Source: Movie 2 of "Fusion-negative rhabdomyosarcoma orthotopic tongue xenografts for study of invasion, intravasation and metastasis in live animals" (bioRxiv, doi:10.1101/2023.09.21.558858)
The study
The authors inject cells of human rhabdomyosarcoma lines (a childhood tumour of muscle lineage) into the tongue of female athymic nude mice, follow the tumours for weeks, and compare this site with injections in the hindlimb muscle and under the skin. The tongue can be imaged in the living, anaesthetised mouse by two-photon microscopy without surgery.

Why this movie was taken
It is a short time-lapse, at cellular resolution, of a tumour in the tongue. The tumour cells are RD cells that stably express EGFP throughout the cytosol (green); host tissue is not labelled in green. No drug or other treatment is described. The cells were probably filmed about 10 days after injection; the exact day is not given for this file. Single panel; each frame is a maximum-intensity projection of a z-stack (2 µm steps). The printed clock (h:min:s) runs from 0 to about 26 min; frames appear to be about 1 min apart. Some file frames are repeats. Scale bar 20 µm.

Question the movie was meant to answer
How do the tumour cells behave in the living tongue over tens of minutes, in shape, position and relation to their neighbours?

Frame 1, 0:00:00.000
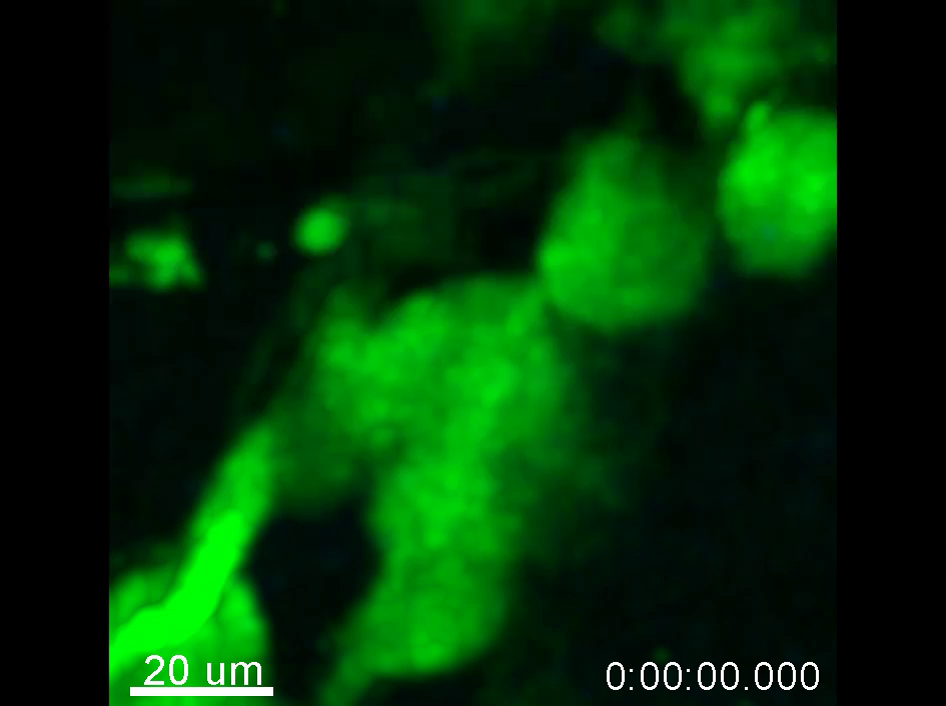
RD cells, a human embryonal rhabdomyosarcoma line, are growing here as a loose group within a living mouse tongue. Such tumours express the muscle regulator MYOD but fail to mature fully [PMC7021771]. Normal myoblasts mature partly by fusing, using the membrane proteins myomaker and myomerger [PMC5461499], and some rhabdomyosarcoma lines still form multinucleated, myotube-like cells [PMC2001589]. So besides crawling, changing shape or exchanging neighbours, these cells might merge. The nude mouse lacks normal T-cell immunity, so the human cells can persist. Only tumour cytosol carries EGFP; the dark spaces are probably unlabelled host tissue, which may confine or guide the cells.

At the start the cells differ in form. Two are rounded and about 24 µm across, while a very bright, narrow cell or process extends about 40 µm, perhaps along a fibre or matrix track. Between them lies a broad mass, probably several overlapping cells, which tapers to a point against one rounded cell. A narrow cleft, about a quarter dimmer than the cytosol on either side, marks that contact, so the two begin as separate bodies of similar brightness. Rounding could mean weak adhesion, preparation for division or a resting shape. The isolated body of about 7 µm could be a cell fragment or part of a process. One frame cannot establish movement.

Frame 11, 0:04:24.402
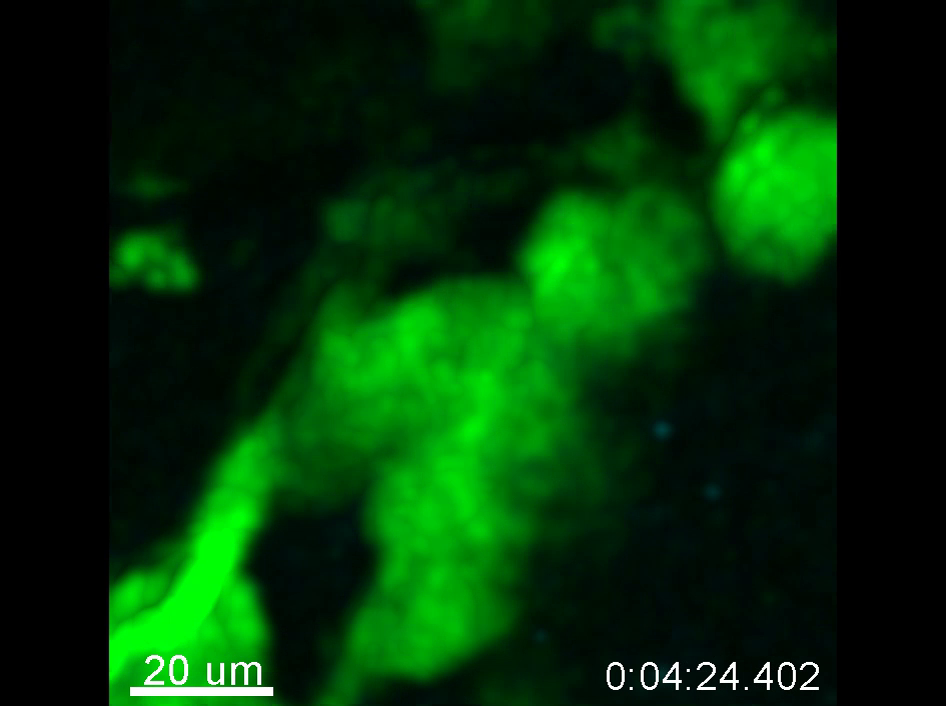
The rounded RD cell beside the central mass is changing shape, while most of its neighbours hold their places. Over about four minutes its tapered end loses roughly 8 µm of bright cytosol, and a brighter lobe develops on the side toward the mass. By now a shallow cleft separates this lobe from a dimmer one. Actomyosin contraction pushing cytosol toward one side could remodel a cell this fast, without the cell having crawled anywhere. An early division furrow, or two overlapping cells shifting in depth, would look similar; EGFP shows neither chromosomes nor membranes, so division is not established.

The isolated small body fades mostly between about one and two minutes and stays faint. It may be a fragment or process tip moving out of the imaged depth, or rupturing and losing EGFP. The second rounded cell, the mass and the slender bright cell barely shift, so whole-tissue drift across the plane cannot explain the local remodelling, although a change in depth still could.

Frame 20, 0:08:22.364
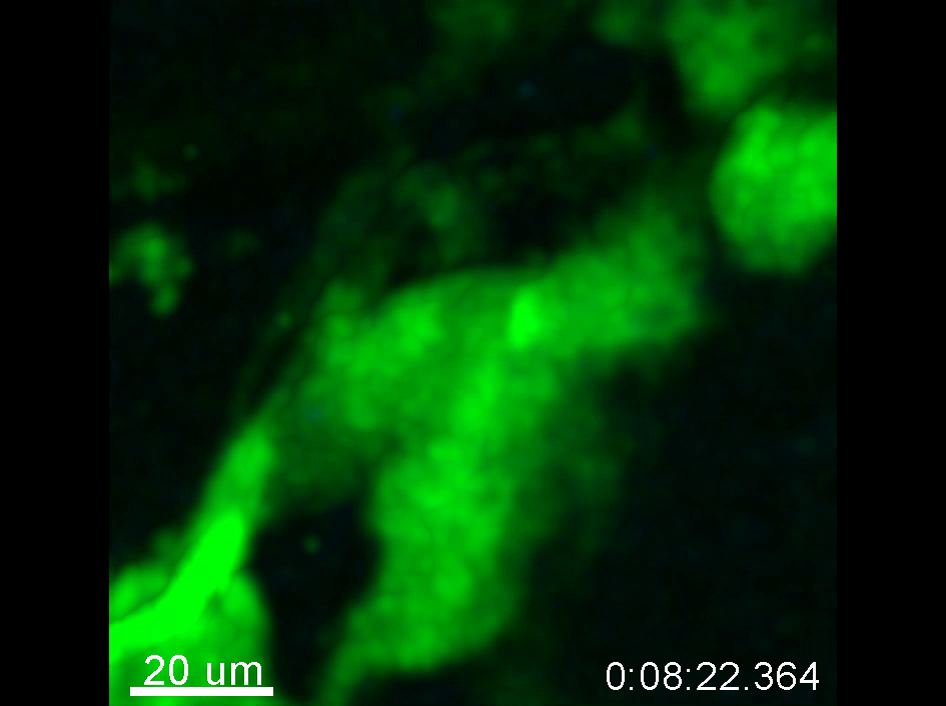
The remodelling RD cell is becoming continuous with the central mass, so the two may be starting to fuse. The bright lobe is still distinct at about five and a half minutes, but by six the cell is nearly uniform, which makes an advancing division furrow unlikely. At about the same time the dim cleft between cell and mass disappears, and EGFP then runs across the contact without a dip. Since 4:24 the cell's side away from the mass's lower cells has pulled in by roughly 8 µm, while its far end largely stays put, so it is not crawling past its neighbours. The projected EGFP on its side has dropped by nearly a fifth since the start, while the mass's side has risen by about 8%.

From about seven minutes a bright spot marks the junction, just on the mass's side of the former cleft, growing into a wedge by now. It is brighter than either body was, so mixing of their cytosols alone cannot explain it; a thick process or a squeezed bridge of cytosol could. In fly myoblasts, actin-rich protrusions push into the partner at the contact for about twelve minutes before overt fusion [PMC4256407]. Cytosolic EGFP does not show membranes, so tight overlap or tilting in depth remains possible. The neighbouring round cell keeps its place and most of its brightness, so the change is local.

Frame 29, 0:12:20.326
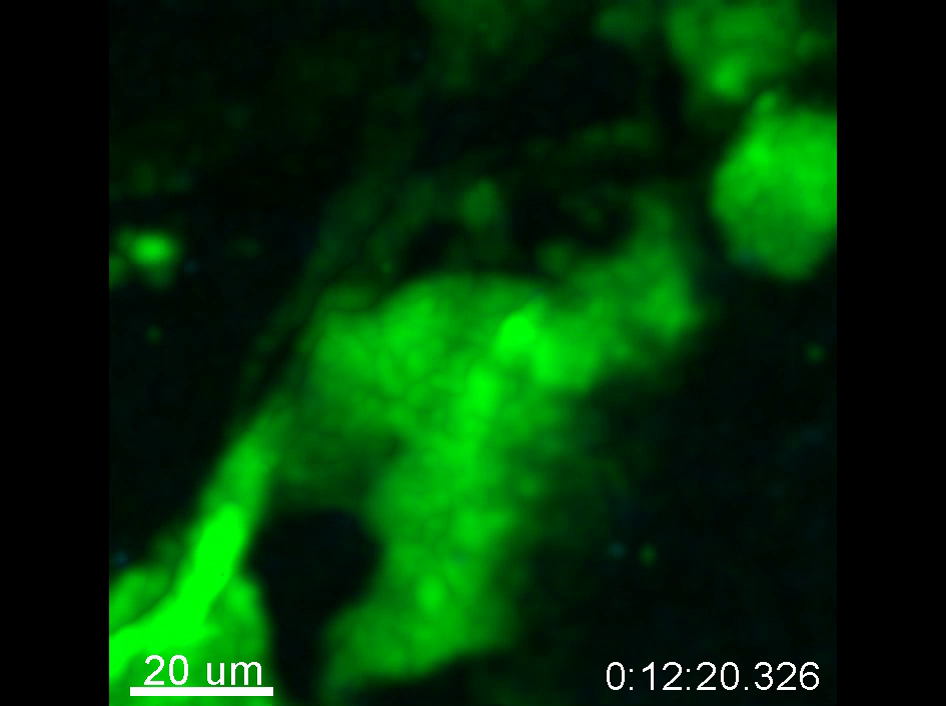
The remodelling RD cell stays continuous with the mass while its cytosol collects near the junction: it bulges along the lower flank, as the opposite flank turns ragged and dim. The bulge appears by about 9:40 and is a distinct lobe by 12:20, roughly 5 µm beyond the former edge. The far end hardly moves. If the cells are joining, this could be cytosol draining toward the shared side. A contracting cortex pushing out a blunt lobe, or tilting in depth, would look similar. The mass gains little over these four minutes although the cell keeps losing signal, so this interval alone does not show a transfer.

The bright wedge has become a compact spot that stays at the junction, apart from the new lobe. This weakens the idea of a broadening protrusion and makes a separate process or locally thick cytosol more plausible.

Away from the mass, a small lobed body at the edge of the field condenses into a brighter spot. It was present from the start alongside the isolated 7 µm body, whose own place stays dim, so that body has not returned. The neighbouring round cell carries a small bump, already there at 0:00, and stays in place.

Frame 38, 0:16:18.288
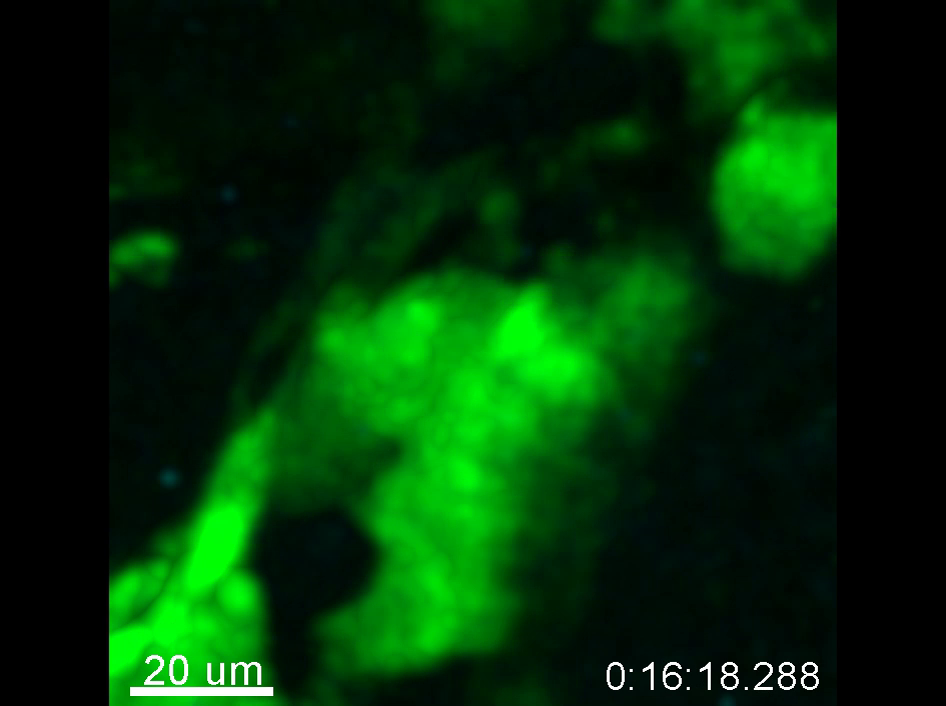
The remodelling RD cell keeps losing signal from its outer part while EGFP builds up beside the junction and in the mass, as expected if its contents are passing toward the mass. The outer part, already patchy by 13:13, is clearly dimmer by 14:06 and only a haze now. Over the same time the lower-flank lobe becomes a compact, bright body about 10 µm across, beside the junction spot. What the cell's side loses over these four minutes is roughly matched by what the mass's side, including part of the lobe, gains. That balance favours cytosol moving toward the mass, by fusion or by the cell drawing itself in, over simple sinking out of the imaged depth. The hazy outer edge stays close to its old position, so the cell has not simply pulled its rear in and crawled. A second, overlapping cell could still contribute to the distinct lobe.

The small lobed body at the field edge dims to a crescent, and the slender cell's continuous streak breaks into an oval and an outer segment, mostly at the end. Such near-simultaneous changes suggest that a shift in depth contributes there.

The neighbouring round cell stays in place and keeps its bump, which has now lasted far longer than typical blebs in other cells.

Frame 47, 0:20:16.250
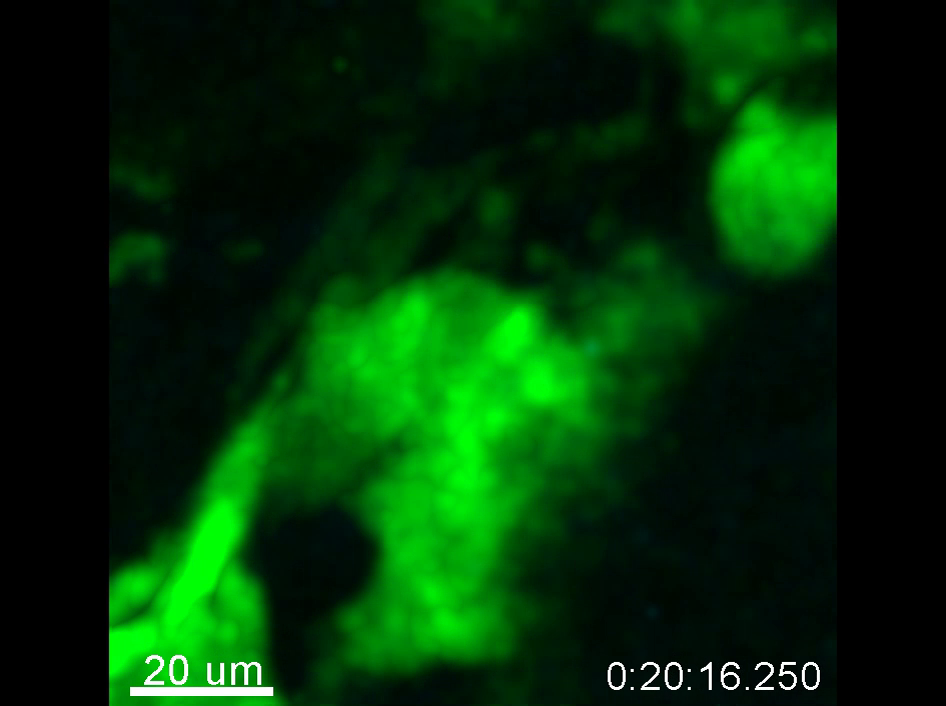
The remodelling RD cell has largely emptied as a separate body, while the mass it adjoins grows brighter, which fits the cell merging into the mass. Its outer part fades further, mainly by 18:30, yet a faint haze still reaches its old far edge. The lobe is brightest until about 17:40, then becomes patchier with a small bright core, but it does not shrink or dim overall. The junction spot narrows and stays in place. The mass's interior, well away from the junction, is now about a tenth brighter than at the start, and the summed signal of cell plus mass has stayed within a few per cent throughout. The round neighbour has not brightened, so a general gain in signal does not explain this. A mass that thickened as it took in the cell would do so. Because the two bodies began equally bright and membranes are unlabelled, a change in depth or overlap cannot be fully excluded.

The slender cell's bright oval lengthens along its own axis from about 14 to nearly 20 µm, mostly by 18:30, partly restoring its earlier streak. It may be stretching along a track, though tilt could do the same. The small lobed body fades to a dim patch. The round neighbour and the unlabelled gap beside the mass hold position.

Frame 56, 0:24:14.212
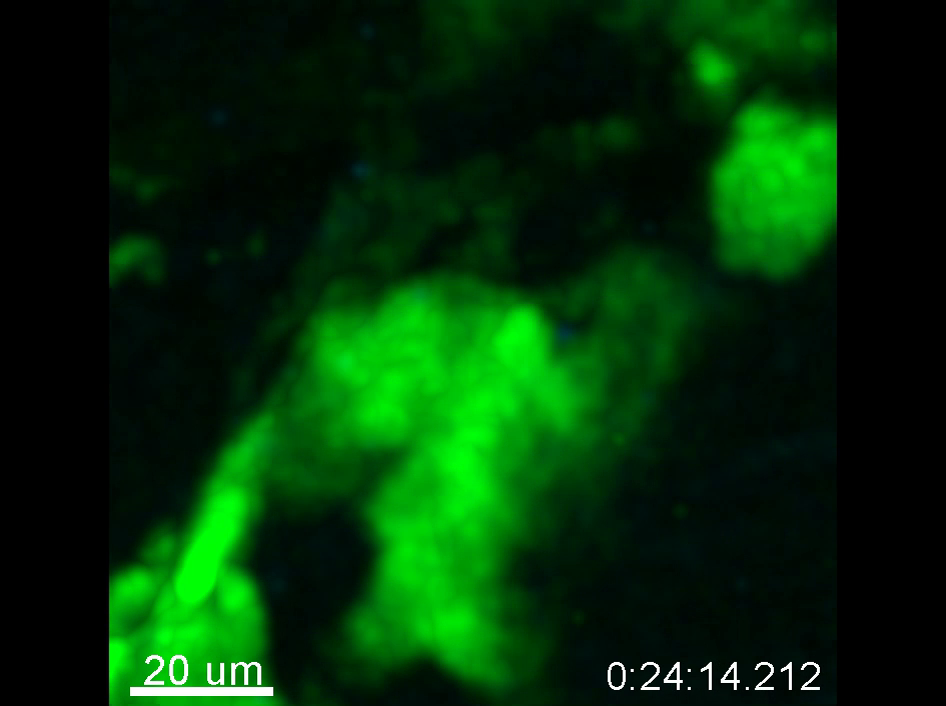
The lobe is being taken up into the mass's outline, so little of the remodelling RD cell remains distinct except a faint haze. The lobe still stands beside the junction spot at 21:35, but by 22:02 it has dimmed at its core and blended into the mass's shoulder. Around then a dark notch opens between the spot and the hazy outer part. The spot thus now belongs to the mass, perhaps as a blunt process or as the last trace of the bridge. Merging fits better than crawling or wholesale sinking, since the mass keeps the brightness it gained. The haze, which keeps roughly its old outline, could be a remnant not taken up, or a deeper cell.

The mass's thin process at its lower end, still faintly visible at the start of this interval, is gone by 22:02, so the cell it belongs to may have withdrawn it, or it may have left the imaged depth.

The slender cell's oval stops lengthening and ends slightly shorter, with its outer segment dimmer, which weakens the stretching idea.

Next to the round neighbour, a body of about 5 µm brightens abruptly by 22:02, across a dark gap. It sits where a dim tumour cell group reaches toward the neighbour and could be a fragment or process tip entering the imaged depth. The round neighbour keeps its place.

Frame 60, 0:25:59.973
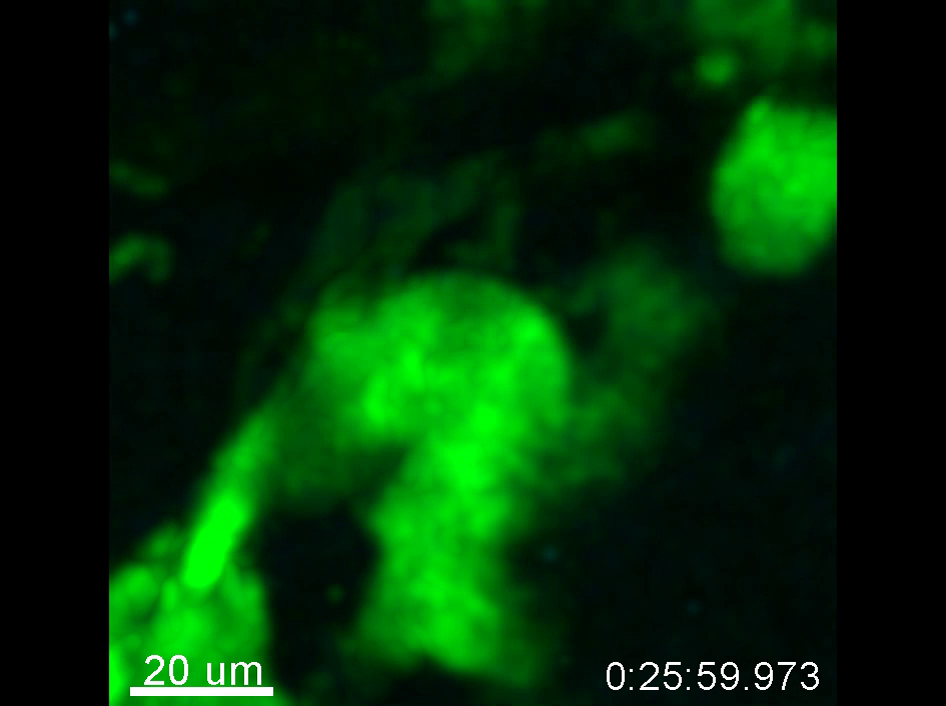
The central mass now ends in a smooth dome, as a fused body would after rounding up, and the junction spot lies within its rim. At 25:07 a bright band joins the spot to the mass, with a dimmer shoulder jutting beyond it; by 25:59 spot and band have blended into one convex edge and the shoulder, the last of the lobe, has mostly dimmed. Cortical tension could smooth the joined outline this way. The slender cell's oval also shortens to about 13 µm and the small body beside the round neighbour dims, so a shift in depth may contribute to these latest changes.

Over 26 minutes the projected EGFP on the remodelling cell's side has fallen by about two thirds, the mass's side has risen by nearly a fifth, and their sum has changed by only about 2%. The round neighbour gains nothing. Fusion of the rounded RD cell with the mass is therefore the likeliest reading, though without a membrane or nuclear marker it remains an inference, and a haze persists across a dark notch where the cell was. The other cells show no clear migration, division or neighbour exchange. They may be held by surrounding tissue and adhesion, though slower migration would escape so short a movie.

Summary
RD cells form a loose group in the living tongue of a T-cell-deficient mouse, probably confined by unlabelled host tissue. Over 26 minutes one rounded cell, about 24 µm across, appears to merge with the central mass while the rest of the group keeps its layout. The cell loses its tapered end by 4:24. The dim cleft separating it from the mass closes at about 6:10, and a bright spot marks the junction from 7:03. A lobe grows beside it by 12:20, as the cell's outer part fades to haze by 16:18. The lobe blends into the mass at about 22:02, and by 25:59 the mass ends in a smooth dome. The cell's side loses about two thirds of its projected EGFP and the mass's side gains nearly a fifth, while their sum changes by about 2%. The authors' legend calls this movie cell-to-cell fusion, and this balance agrees better with fusion than with the cell sinking out of view. It is not proof, because membranes and nuclei are unlabelled. The slender cell's bright streak breaks up by 16:18, lengthens, then shortens to about 13 µm. The round neighbour stays put throughout.

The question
The movie answers partly. Relation to neighbours holds the main event: two bodies with a cleft between them at 0:00 are continuous by about 6:10, and one has almost no separate bright body by 18:30. Muscle-lineage cells can fuse through myomaker and myomerger [PMC5461499], and another rhabdomyosarcoma line forms myotube-like multinucleated cells [PMC2001589], so fusion is plausible here; the movie does not show which molecules act. Position is clear: the round neighbour and mass hold their places and no cell crawls past another, so any migration in the plane is slow or absent. Shape is less certain, since a maximum projection cannot fully separate remodelling, overlap and movement in depth; several dim bodies elsewhere also fade. With one such event in one field, frequency cannot be judged.

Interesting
First, two rounded cells about a cell's width apart behave differently: one merges with the mass while its neighbour barely changes. Only the first starts against the mass, but the cells might also differ in maturation or fusogen expression. I am confident of the contrast and moderately confident of fusion. Mixing cells with two different cytosolic colours, plus membrane and nuclear markers in full z-stacks, would test it; here both bodies began equally bright, so mixing itself cannot be seen.

Second, the mass has a thin process at its lower end at 0:00 and 8:22 that fades from about 14 minutes and is gone by 22:02. A cell may have retracted it or detached from matrix, though a depth shift is possible. Confidence is low to moderate; labelling F-actin and imaging collagen by second harmonic could decide.

Third, faint strands run beside the slender cell and arch over the mass in several frames, roughly following the slender cell's axis. They could be thin tumour processes or host fibres giving weak autofluorescence. Confidence in their identity is low; spectral imaging and a membrane-labelled tumour line would distinguish them.

